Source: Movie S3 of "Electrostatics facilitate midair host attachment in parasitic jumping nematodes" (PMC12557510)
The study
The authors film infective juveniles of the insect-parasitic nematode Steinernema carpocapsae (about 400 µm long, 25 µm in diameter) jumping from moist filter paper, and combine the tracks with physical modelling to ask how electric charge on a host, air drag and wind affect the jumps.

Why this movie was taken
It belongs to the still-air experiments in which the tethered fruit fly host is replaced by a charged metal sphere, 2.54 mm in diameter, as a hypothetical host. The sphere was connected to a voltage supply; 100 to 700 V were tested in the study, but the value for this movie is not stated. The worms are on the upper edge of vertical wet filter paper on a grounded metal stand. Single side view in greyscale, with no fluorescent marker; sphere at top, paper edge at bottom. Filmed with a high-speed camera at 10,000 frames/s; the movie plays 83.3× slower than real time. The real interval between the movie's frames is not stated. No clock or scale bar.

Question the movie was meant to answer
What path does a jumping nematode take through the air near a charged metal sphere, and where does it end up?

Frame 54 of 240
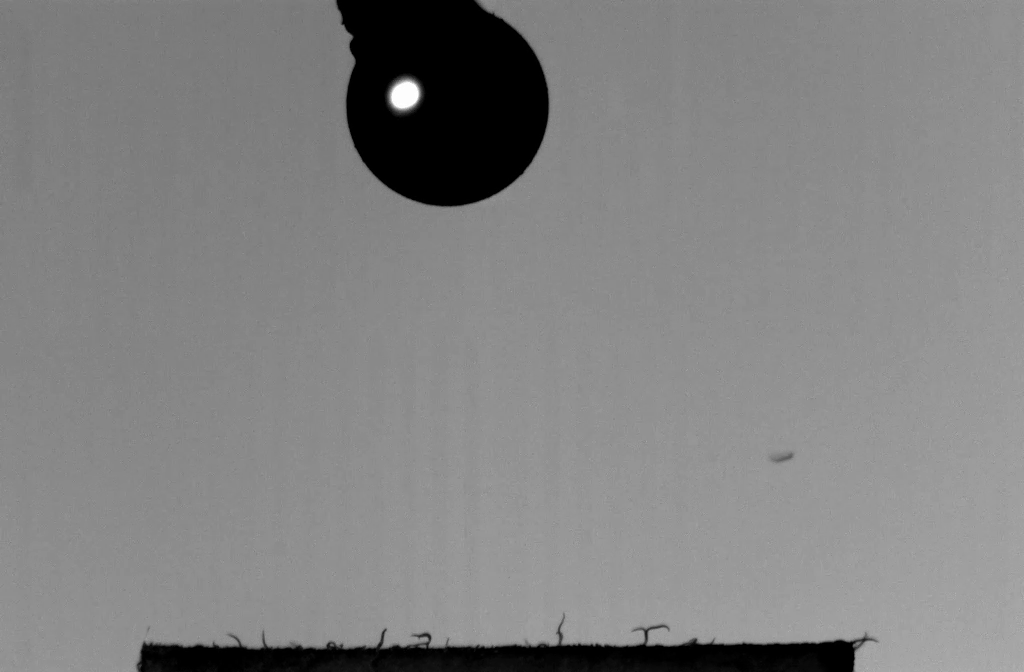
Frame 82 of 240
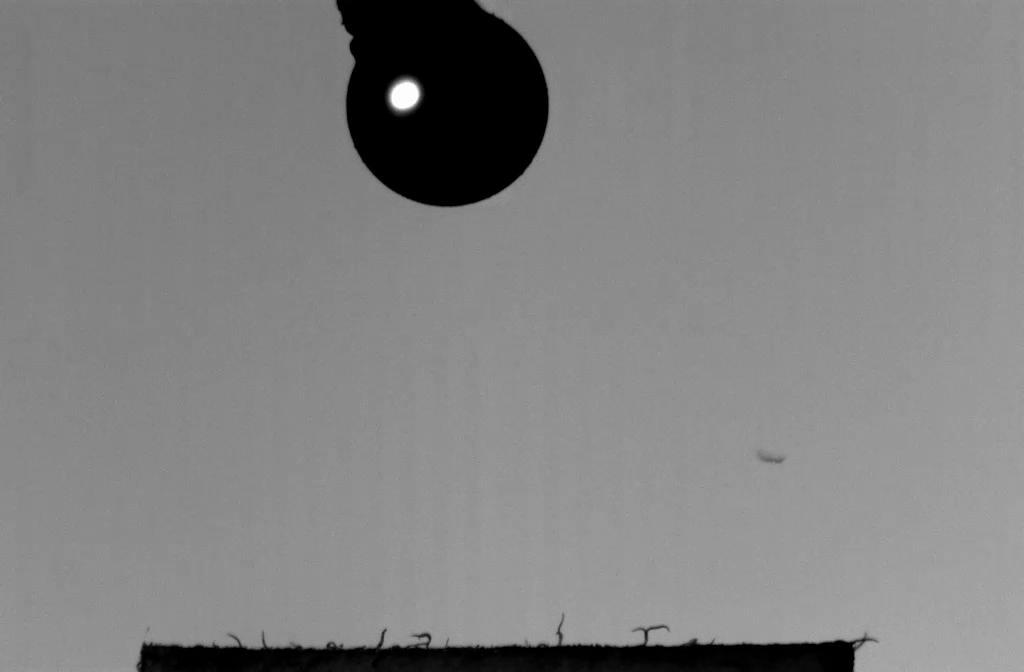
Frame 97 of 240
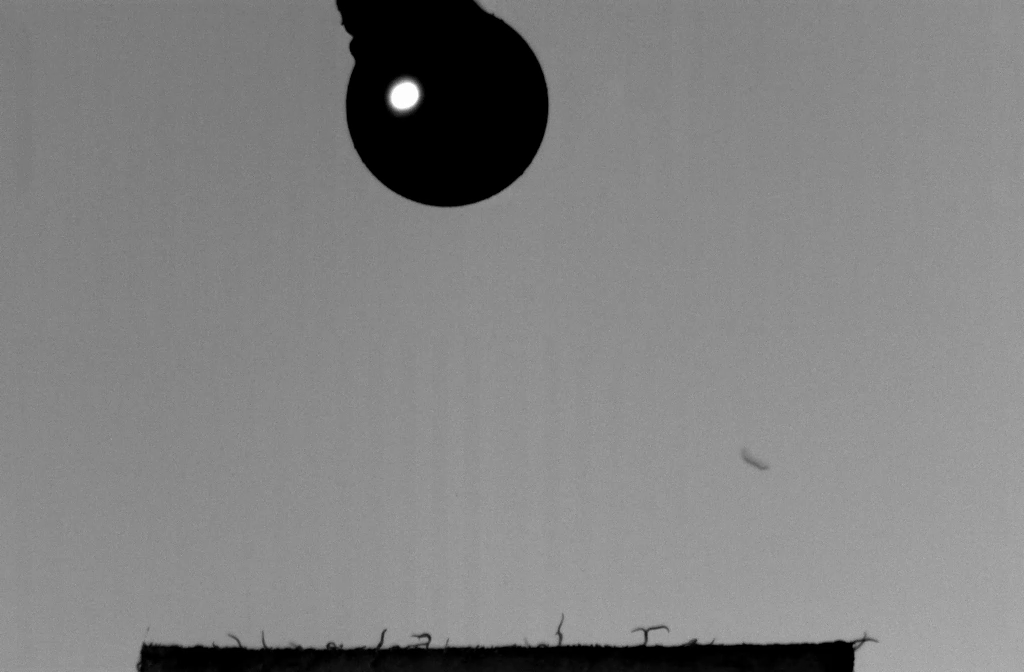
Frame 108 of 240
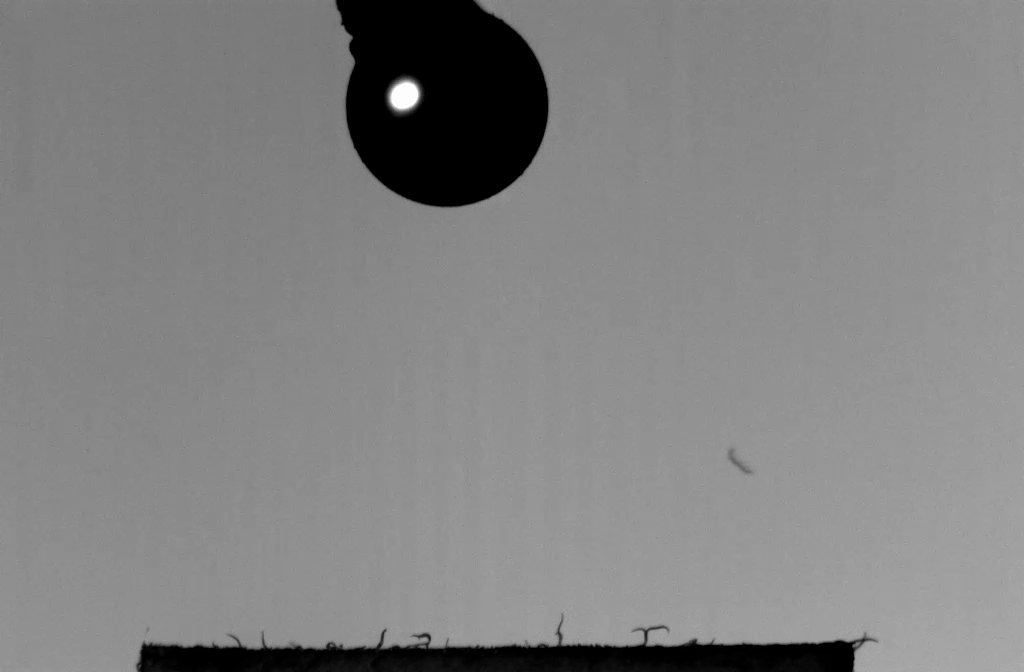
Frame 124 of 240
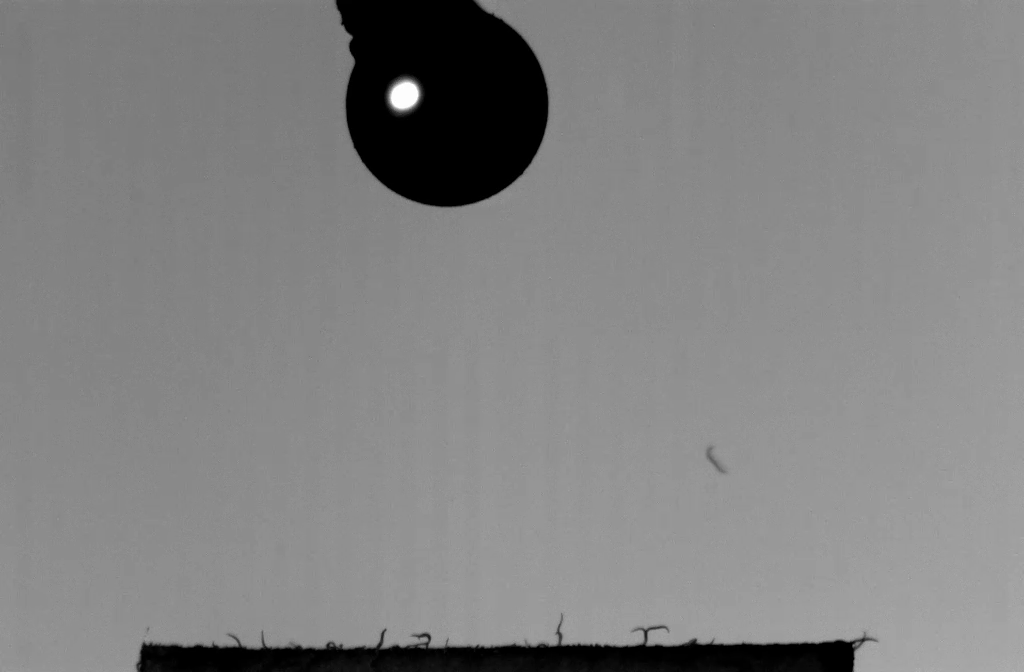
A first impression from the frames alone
The growth of the pull fits a fixed net charge kept through the flight, not polarisation of a neutral body. Seen: inward drift is slow and nearly steady, and the climb grows gradually as the worm approaches. In the earlier track fit, an inverse-square pull with drag and gravity followed the path within about 0.02 mm, while polarisation alone missed by about 0.3 mm. Established: a body touching grounded wet paper under a charged object acquires opposite charge by induction, and air insulates it after take-off. Inference: the worm carries away a charge that does not noticeably leak over roughly 90 ms (if frames are 0.4 ms apart). Charge is then set once, at release.

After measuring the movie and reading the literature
Jumping worm keeps its charge while airborne
In two filmed jumps, the pull that brings a worm to a charged ball or fly fits a net electric charge carried from take-off, as the authors already assume, with most of it kept for roughly 80 milliseconds; merely being polarised in the air would grow in the wrong way with distance.

A jumping nematode overshoots to the right of a charged metal ball, almost stops in the air, then drifts back and rises to touch it. The first reader held that the growth of this pull reveals a net charge set at take-off and kept in flight. The films cannot test this directly: there is no voltage reversal, no uncharged ball and no second camera. What they allow is a comparison of force laws, and it favours the reader, whose idea is essentially the authors' own model.

For the slow return, frames 46 to 233, a constant charge near a grounded plane follows the path to 0.025 mm, and a scan of the force law picks an exponent near two; the fifth-power law of an induced dipole misses by about 1 mm. The reader's '0.3 mm' for polarisation is reached only with negative drag. If the sphere was at 700 V, as a match to SI Fig. S4b implies, even a perfectly conducting worm would feel a dipole pull about thirty times too weak. A steady draught, or a charge following the local field, also fails.

The charged-fly movie S2 agrees (0.02-0.06 against 1.4-1.8 mm), making two of two slow flights. The charged jump in S1 is too fast to discriminate. With a grounded fly the worm falls back.

Constancy is less secure than net charge. Decay times of 0.1 s or less are rejected. But letting drag depend on body orientation makes a loss of 7-29% over 75 ms fit better, and S2 allows 4-34%; without the plane the sign reverses. I claim only a decay time of at least about 0.2 s. Other results also show the model is imperfect: free gravity returns 9.83 m/s2 in the best model but 5 to 8 in others and in S2, and the extra dipole pull comes out slightly negative.

The paper states that q stays constant, fits that model and draws the induction steps. It does not fit polarisation alone or bound leakage. In SI Fig. S4b its own fit misses this track's return by several tenths of a millimetre; my fits also worsen when launch is included. Charged dust holds charge for a day or so even when humid, so retention is expected.

Seen: a net-charge force in two flights. Untested here: its sign, when it was set, and whether induction or rubbing set it. The finding is sound but ordinary.

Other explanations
1. Polarisation of a neutral body: rms ~1.1 mm and ~30x too weak in the main movie; 1.4-1.8 mm in S2. Not excluded in S1 right. Probability <0.02 as sole cause in the two slow flights.
2. Steady air draught: rms 0.275 mm with physical drag; 0.091 only with negative drag. Draught + polarisation of any size 0.095 mm, but needs near-weight updraught plus 6x the possible polarisability; with the cap 0.196. Probability ~0.02. S4 shows a draught alone can nearly hold a worm up.
3. Charge that tracks the local field: rms 0.485 mm. Rejected.
4. Leaking charge: tau of 0.1 s or less rejected (>=0.20 mm, isotropic drag); losses up to about a third remain possible.
5. Rubbing at take-off rather than induction: the track cannot tell; the paper argues for induction from the q-E trend and consistent attraction.
6. Wrong host centre or tracking artefact: a phantom host 3 mm left fits at 0.27 mm; 3 mm right at 0.14 mm with negative drag. Unlikely.

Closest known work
PMC12557510 (source, opened): nearest; same animal, model and claim of induced, constant charge. Left as new: only the explicit polarisation-only and leak comparisons on two tracks.
PMC7616434 (ticks, passages opened): attraction to both polarities equal, read as induced polarisation or image charging rather than fixed surface charge; no free-flight force law.
PMC9802237 (levitated dust, passages opened): isolated charged particles keep charge for days, about a day or less near saturated humidity, so retention over 0.1 s is expected.
PMC11267234 (moth pollination; search hit only, not opened).
The C. elegans-bumblebee work (source ref. 33) was not found in the searches.

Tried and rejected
- First forward-integration script timed out; second started from a wrong force scale; both discarded.
- Forward 3D polarisation fits did not converge reliably; replaced by an integral linear regression. Forward fixed-charge fits including launch gave 0.07-0.15 mm and preferred a depth offset of 2.4-4.3 mm.
- Scanning depth in the regression did not improve the isotropic fixed-charge fit (best depth 0); with anisotropic drag plus leak it chose 1.4 mm for almost no gain. Depth was not scanned for polarisation alone.
- First tracks of S1 right, S2 and S4 locked onto legs or paper; redone with seeds. S1 right after frame ~48 was still the leg and was cut.
- The 16% loss seen with anisotropic drag moves from 7% to 29% with plane height, so it is not claimed.

